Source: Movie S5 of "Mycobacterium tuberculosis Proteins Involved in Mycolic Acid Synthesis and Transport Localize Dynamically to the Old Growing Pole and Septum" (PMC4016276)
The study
The authors tag Mycobacterium tuberculosis enzymes that make mycolic acids, the long-chain lipids of the mycobacterial envelope, with GFP. They express them in the harmless, rod-shaped relative M. smegmatis (strain mc2 155) and follow them as the bacteria grow and divide.

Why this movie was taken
It is one of a set of time-lapse films, one per tagged protein. Here the bacteria express KasB, a condensing enzyme of the FAS-II system, with GFP at its N-terminus, from an acetamide-inducible promoter; no second fluorescent fusion is present. Bacteria grow at 37°C under an agar pad with a low dose of inducer (0.02% acetamide); time zero follows about three hours of pre-incubation at 37°C. Wide-field microscopy. Left panel: bright field (shown in red) merged with GFP (green). Right panel: GFP only. One frame per hour, clock printed from 0 to 19 h. Scale bar 5 µm.

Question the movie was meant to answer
Where in the cells is GFP-KasB signal found after induction begins, and does its distribution change as the bacteria grow and divide?

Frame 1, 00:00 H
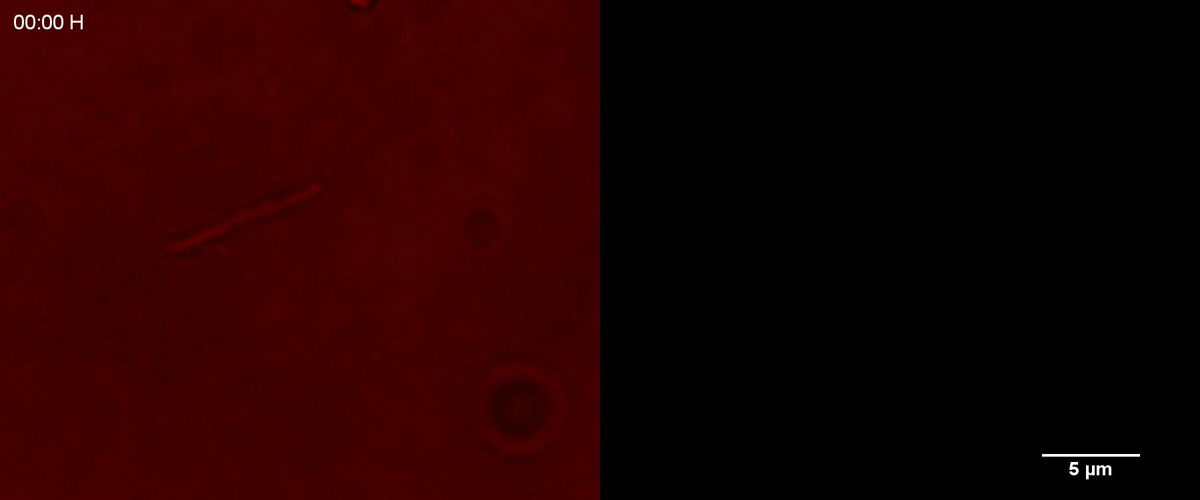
Mycobacterium smegmatis is a rod that grows by adding envelope at its poles, the old pole usually faster, and divides by building a septum near mid-cell. Each new stretch of wall needs mycolic acids, very long lipids that form the outer membrane. Their chains are made in the cytoplasm by FAS-II, a set of separate enzymes working in cycles: the condensing enzymes KasA and KasB join malonyl units to a growing chain carried on the protein AcpM, and other enzymes then reduce and dehydrate it. KasB is thought to act mainly in the last rounds, bringing chains to full length. The film asks whether GFP-KasB spreads through the cytoplasm or gathers where envelope is being built, at poles and septa.

At time zero one rod lies isolated under the pad, slightly bent and about 8 µm long. That is long for a single newborn cell, so it is probably close to division or already two attached daughters; bright field cannot resolve a septum here. It shows no detectable GFP-KasB. With so little inducer, the fusion has probably not accumulated enough, or its GFP has not matured, to rise above the detection limit. This dark cell is the baseline for later localization.

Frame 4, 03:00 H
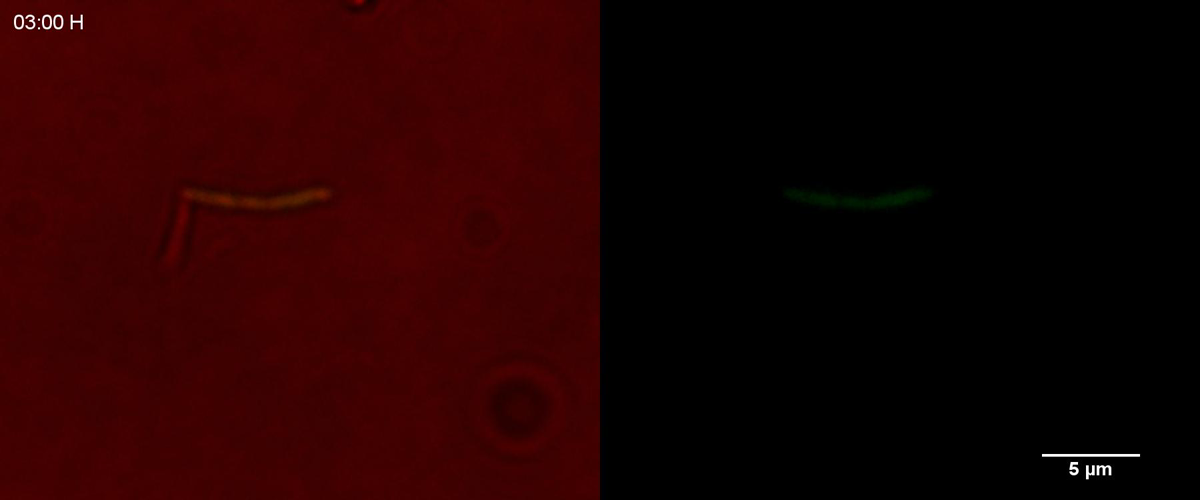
The rod at time zero now looks like two attached sister cells, because its two halves have separate fates. One sister switches on GFP-KasB: its signal is barely detectable at 1 h, clear at 2 h and brighter at 3 h, as inducer drives synthesis and GFP matures. This cell also elongates, from roughly 6 to 7.5 µm in the last hour. The other stays dark and near 4 µm, so it is probably damaged or metabolically inactive; plasmid loss could explain missing GFP, but not by itself the lack of growth. The sharp boundary suggests their cytoplasms were already separated.

Between 2 and 3 h their shallow bend becomes a sharp V, resembling the snapping known in mycobacteria, when the outer wall at the junction breaks on one side and leaves a hinge.

GFP-KasB fills the growing cell without clear polar foci, suggesting a mostly cytoplasmic pool so far. Its signal drops by about a quarter at one point, roughly 2.7 µm from the hinge and so clearly off-centre. This might be an early septum displacing cytoplasm, but one shallow dip is too little to call.

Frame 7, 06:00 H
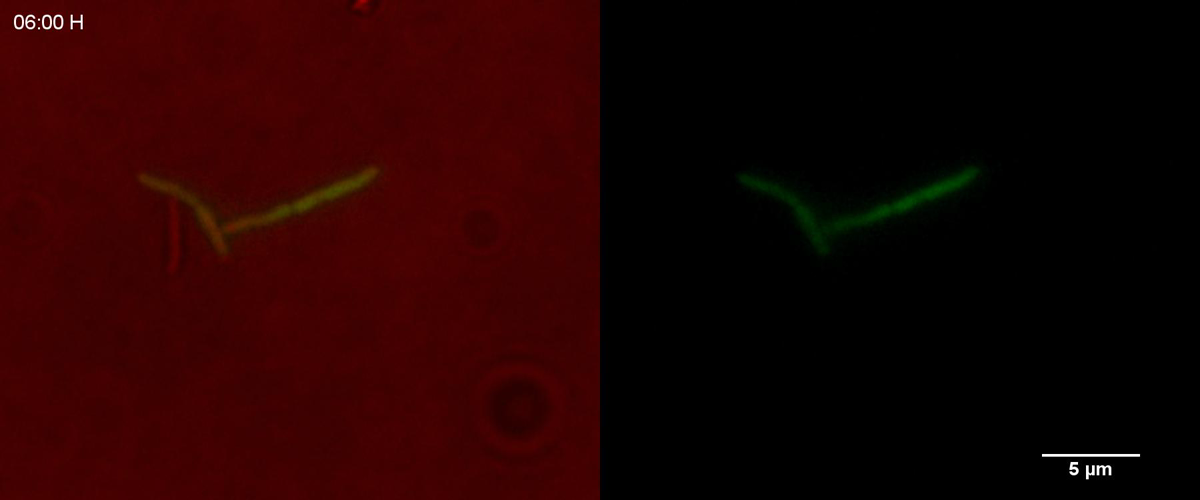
The active cell divides, and both daughters keep growing. At 4 h it kinks at one point where GFP-KasB signal drops, close to the faint dip noted at 3 h, so that dip was probably a forming septum. The split is unequal, about 3.5 and 5.5 µm, as is common in mycobacteria, where the poles grow at different rates. By 6 h the daughters are about 6 and 8 µm, and the shorter one bends and slides its new end past its sister, showing that the cells have come apart there. Its other end has moved beyond the dark cell, which still neither grows nor fluoresces.

GFP-KasB brightens until about 5 h, then levels off, probably as growth dilutes new synthesis. It still fills both daughters without stable polar foci. At 6 h a narrow gap crosses the longer daughter near its middle, probably the next septum excluding cytoplasm; KasB shows no clear band there. The dimmer inner half may simply be out of focus.

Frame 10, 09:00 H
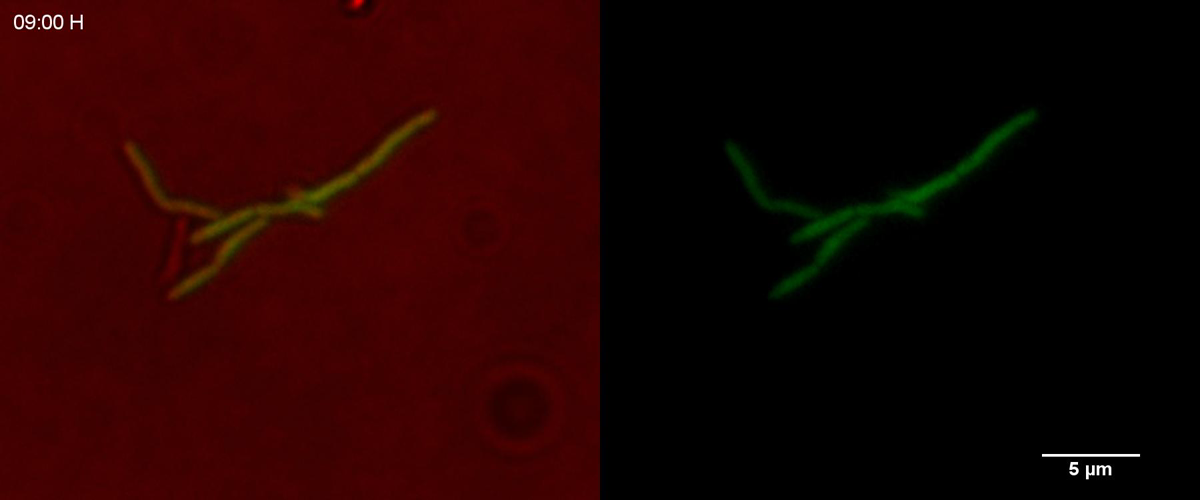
Both daughters divide again, giving four growing GFP-KasB-positive cells. The shorter daughter folds into a sharp V at 7 h, and by 9 h its products lie apart, so the bend at 6 h was probably already its division site. The longer daughter kinks at 7 h near the gap seen at 6 h, confirming a septum. Its products then slide past each other as their new ends elongate, overlapping by 9 h. Combined length roughly doubles in three hours, from about 14 to 27 µm, while the dark cell remains inert and is nudged aside.

Narrow gaps now cross three of the four cells, probably the next septa. GFP-KasB dips there and fills the cells elsewhere without lasting polar foci, though hourly frames could miss brief recruitment. The brighter junction is probably just two overlapping cells. Overall signal holds roughly steady, suggesting synthesis keeps pace with dilution. The longer daughter's inner half is no longer dim at 7 h, supporting a focus effect.

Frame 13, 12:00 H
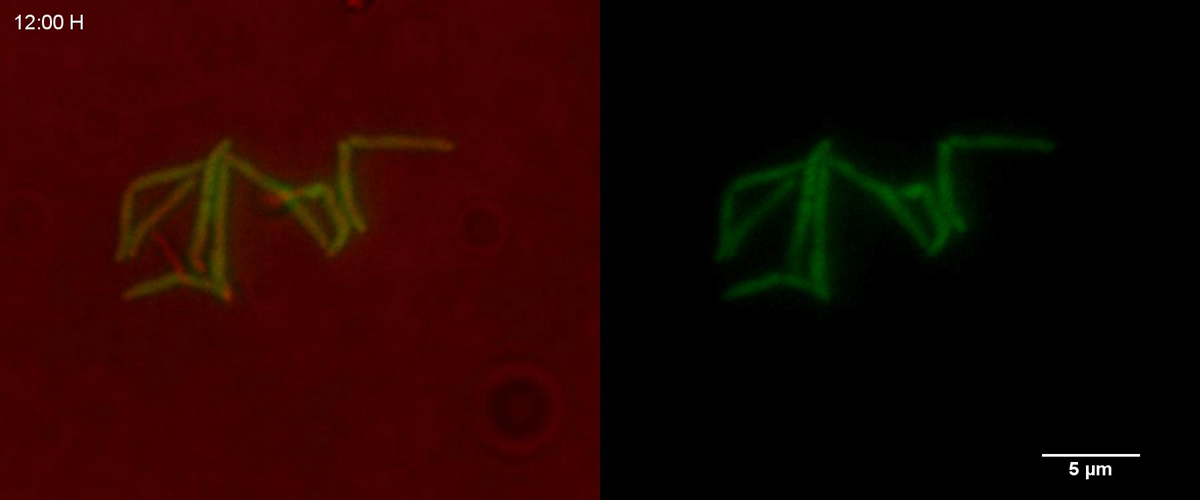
All four GFP-KasB-positive cells complete another division, giving eight by about 10 h, and a further round is starting. The three gaps seen at 9 h, and the existing bend in the fourth cell, become sharp kinks by 10 h, so the gaps were septa. The sisters then fold at these hinges, some into narrow Vs, while their free ends extend. By 12 h the outermost arm has bent to a right angle near its middle, probably making nine cells, and several others bend near their middles, probably at new division sites. Total length again doubles in three hours, to roughly 55 µm, so expressing the fusion is not visibly slowing growth. The dark cell still shows no growth or GFP.

GFP-KasB still fills the growing cells, with no lasting enrichment at poles or fresh hinges, which fits a mainly cytoplasmic enzyme. The brighter patch beside the inner cells at 11 h is probably overlap. Signal looks stronger at 11 h and weaker at 12 h, but focus shifts make a change in KasB level uncertain.

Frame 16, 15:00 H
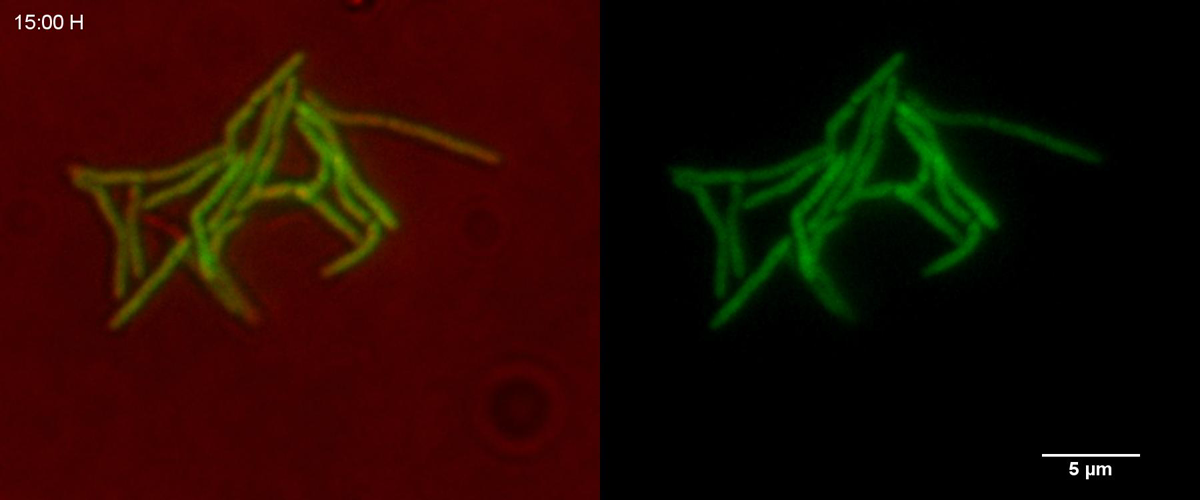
The colony goes through another round of division while staying folded into a compact cluster. By 13 h most bends seen at 12 h are sharper kinks, and by 14–15 h new ends extend past each other and sisters pack side by side. The lowest pair shows the sequence well: a shallow bend sharpens, then the outer sister comes apart by 14 h. Roughly 16–18 cells are now present, totalling perhaps 90–100 µm, so growth remains near exponential, though overlap makes both counts rough. The outermost cell nearly doubles, from about 5.5 to 10.5 µm, and a faint dip in GFP-KasB part-way along it suggests that it is about to divide. The dark cell stays inert.

GFP-KasB brightens by roughly 15–25% from 13 to 15 h in two cells lying alone, so the fusion is probably accumulating faster than growth dilutes it, although better focus could contribute. The brightest patches lie where cells overlap or crowd. Isolated rods remain filled to their tips, and the uppermost cell shows a narrow gap, probably a new septum, without a flanking KasB band. This still favours a cytoplasmic pool. The blurred lowest cell has probably been pushed out of focus.

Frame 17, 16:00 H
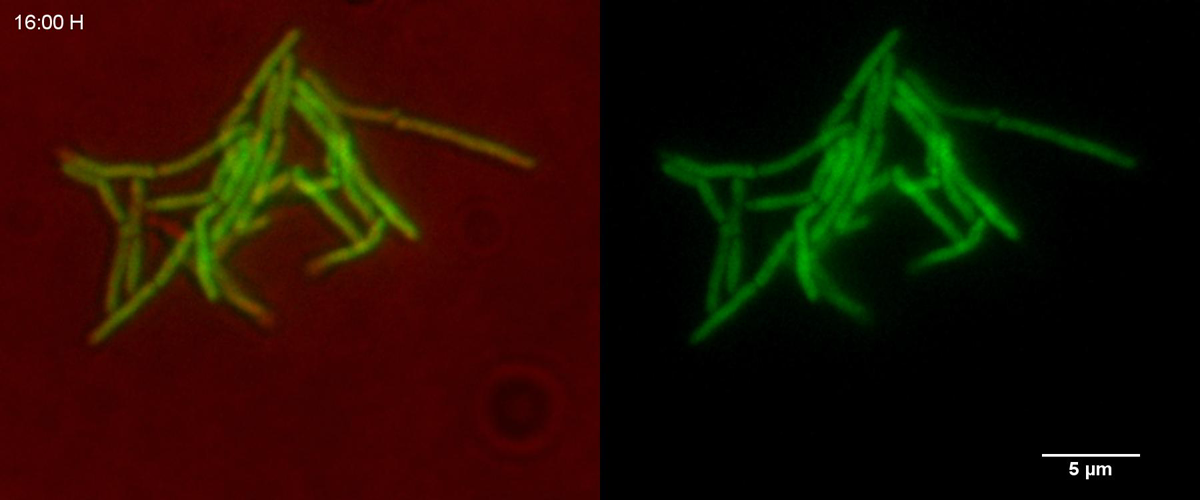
Another round of division spreads through the colony while the cells keep elongating. In the outermost cell, a faint dip in GFP-KasB becomes a clear step between two offset ends, confirming the division expected at 15 h. Its outer sister lengthens from about 6 to 7 µm in the hour. The gap in the uppermost cell also becomes a notch, so it was a septum. The inner bridge opens as sisters part there, and one new end pushes past the junction. Narrow gaps now cross several cells on the dark cell's side, probably the next septa. Hinged sisters continue folding into side-by-side stacks, so the cluster becomes denser as well as wider.

GFP-KasB brightens even in cells lying alone, by about 10% in one and 30% in another, so more fusion protein is probably accumulating, and stacking cannot explain the whole rise. It drops at the gaps without a flanking band and fills the cells between them, consistent with cytoplasm being excluded by the septum. The brightest central patches coincide with stacked cells, and fading at some tips is probably due to focus, so neither shows polar relocation. The dark cell remains inert.

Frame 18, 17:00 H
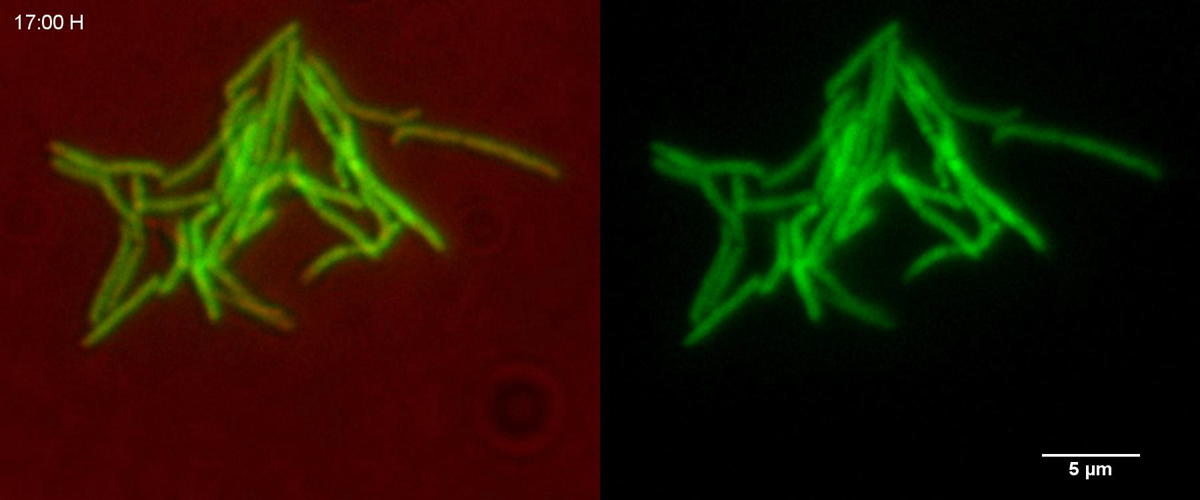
The division round seen starting at 16 h moves into separation, as sister cells break apart at their septa and extend their new ends past each other. In the outermost pair, the small step becomes an overlap of about 1.3 µm, and the outer sister lengthens from roughly 7 to 9 µm. The uppermost cell's notch opens in the same way, leaving its sisters partly side by side. Near the dark cell, a gap across a straight rod becomes an offset break, confirming a septum there. Such overlaps probably reflect elongation from both ends while neighbours and agar limit movement. Another inner sister swings at its junction and lengthens, forming a narrower V.

GFP-KasB rises again, by about 15% in cells lying alone, so the fusion keeps accumulating while the cells grow. It fills the newly exposed ends about as evenly as the rest of each cell, so separation brings no visible polar recruitment. The brightest spots lie at crossings and stacks, where signals add, so they are not good evidence for KasB foci. The dark cell remains without GFP.

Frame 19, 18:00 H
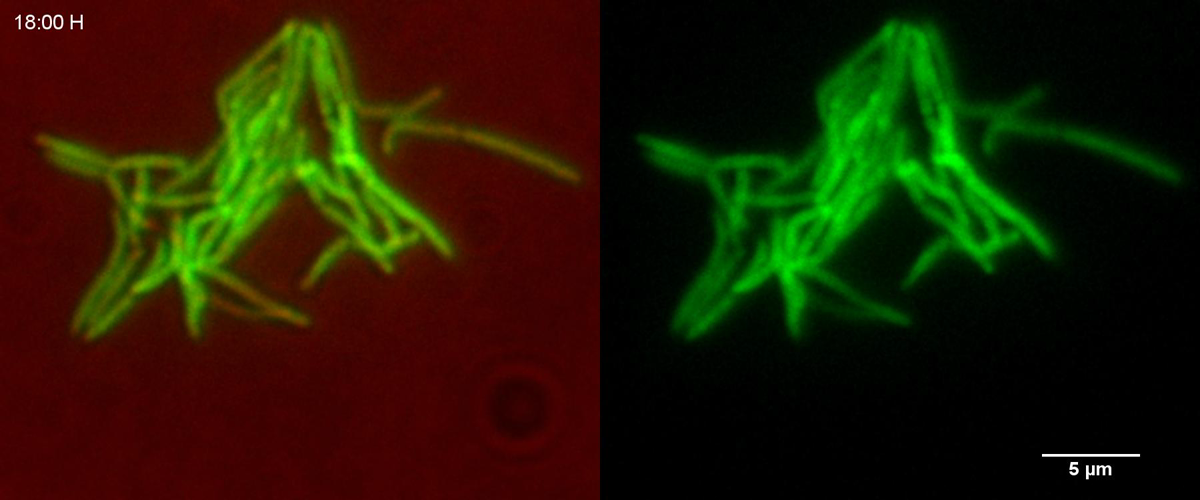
The colony's new sister cells now mainly elongate after separating, so their freed ends slide past, cross and bend around one another. In the outermost pair, the overlap of about 1.3 µm becomes a cross of roughly 2.5 µm: one end turns outward while the other curves back, and the outer tip also moves farther out, consistent with growth at both ends. In the central stack, rods lengthen into the remaining gaps and align side by side. On the side facing the outermost pair, a long rod's smooth line becomes a sharp elbow, probably a division site giving way, and a new end protrudes about 1 µm past a nearby junction.

GFP-KasB is brightest at that elbow and at a neighbouring junction, where several cells or ends meet, so overlap is the likelier cause than recruitment to new poles. The freely exposed crossed ends have no polar caps, still favouring a mainly cytoplasmic pool, although these rods are slightly blurred, which could hide a small focus. The long outermost cell holds nearly the same GFP-KasB signal as at 17 h, so the widening contrast with the centre probably comes mainly from stacking there, not from loss of the fusion.

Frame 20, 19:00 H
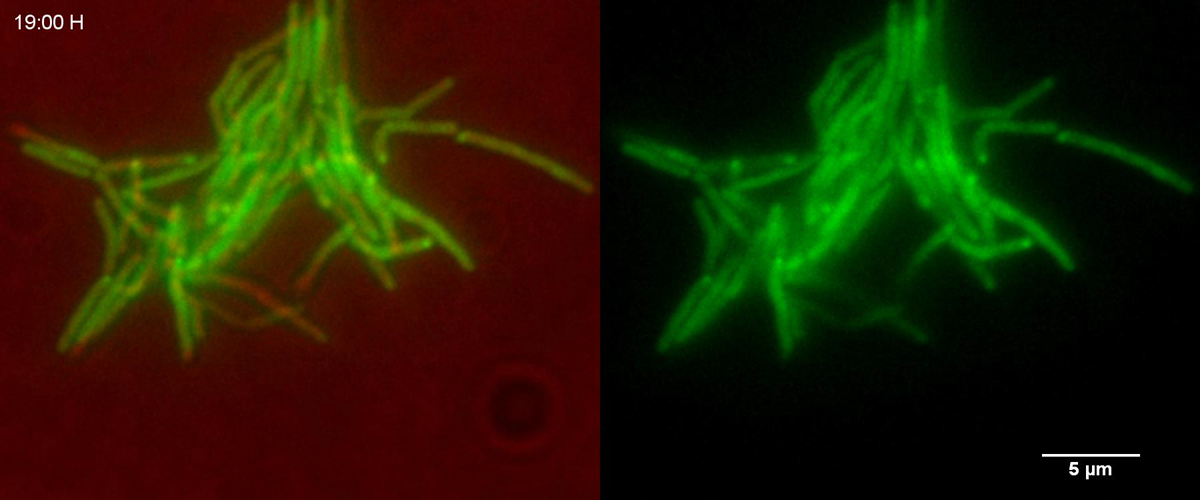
The colony keeps dividing while new ends slide out of its folds. The long outermost cell breaks in two: a sharp step splits it unequally into about 5 and 7.5 µm sisters. The hinge at the colony's apex opens into parallel cells that extend out of view, so total length can no longer be estimated. The lowest rods lie side by side with their tips close together, and the dark cell can no longer be told apart among its neighbours.

GFP-KasB still fills the cells, but small bright spots now stand out. Those at crowded junctions could be overlap. Three are harder to dismiss: at the hooked sister's free tip, on the outer sister's end at the new step, and at the free tip of an inner rod. The first two are about 40% brighter than the cell behind them, and both lie on ends made by recent divisions, whereas the outermost cell's far tip has no cap. They may be local KasB pools at new poles, where envelope synthesis starts after separation, although aggregates of accumulated fusion are also possible and an end curving out of plane could look bright too. These rods are sharper than an hour ago, so the spots could have been present but hidden at 18 h. Most KasB still appears cytoplasmic.

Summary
*M. smegmatis* rods build new envelope at their poles, divide by a septum and then part. FAS-II enzymes such as KasB supply the long chains for its mycolic acids. The initial rod, without detectable GFP at 0 h, behaves as two attached sisters. One stays dark and does not grow. The other shows faint GFP-KasB at 1 h and clear signal at 2 h, and founds the colony.

It divides at about 4 h. Its descendants number four at 9 h, eight by about 10 h and roughly 16–18 at 15 h. Total length doubles about every three hours from 6 to 12 h, so the fusion does not visibly stop growth. Narrow gaps in GFP-KasB often precede kinks, as expected if septa exclude cytoplasm. Sisters then fold at hinges and slide past each other, making a dense, stacked cluster by 17–19 h. GFP-KasB brightens early and stays roughly level per unit of cell length from about 5 to 10 h. It then climbs: one outermost lineage, lying clear of the stack, brightens by about 70% between 13 and 17 h, so the fusion accumulates. At 19 h small bright spots stand out against the general fill, some on free ends.

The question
GFP-KasB is found mainly throughout the growing cells, and this pattern persists through several divisions. The 6 h frame shows it best, because the two daughters are well exposed; the outer cells at 15 and 17 h agree. Signal drops at septal gaps without a visible flanking band. In the study's companion films, GFP alone (Movie S1) fills cells just as evenly, so the even fill says nothing specific about KasB, whereas GFP-KasA (Movie S4) forms bright spots, many at tips, so strong foci can be seen by this imaging. At 19 h GFP-KasB spots appear at junctions, a fresh division step and exposed tips; GFP alone shows no comparable spots in its crowded colony up to 15 h. Some KasB may therefore gather at new poles late on. Other work reported GFP-tagged KasB in the cell wall, mostly at the poles, in *M. smegmatis* and BCG [PMC4014462]; most of this film does not show that. The movie answers partly: it shows a widespread pool clearly, but wide-field blur, hourly sampling and no membrane or pole-age marker leave local recruitment unresolved.

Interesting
1. One of two sisters neither grows nor expresses GFP-KasB. Lack of GFP alone would not prove inactivity: in a companion GFP-KasB film (Movie S10) some cells grow for hours before their signal appears. Here the arrest is clear, its cause is not; the cell may be dead, damaged or dormant. A viability dye, an inducer-independent reporter and tracking many sister pairs would separate these.

2. Some divisions are unequal, about 3.5 and 5.5 µm at 4 h, and 5 and 7.5 µm at 19 h. In *M. smegmatis* the septum is placed close to mid-cell and unequal polar growth afterwards makes sisters differ [PMC3438161]. The first dip, already off-centre at 3 h, could fit a septum placed earlier. I am fairly sure of the asymmetry, but not of pole age. Pulse-labelling the wall with a fluorescent D-amino acid and tracking lineages would test it.

3. The spots become visible late, when cells are crowded and GFP-KasB is abundant. Two on exposed ends are about 40% brighter than the cell behind them and sit on recently made poles, so overlap is unlikely there. They could be FAS-II assemblies at growth sites or aggregates of excess fusion; with a single frame, confidence is low. Z-stacks at shorter intervals, a range of inducer doses, a GFP-only film run equally long and native-level tagging would distinguish these.

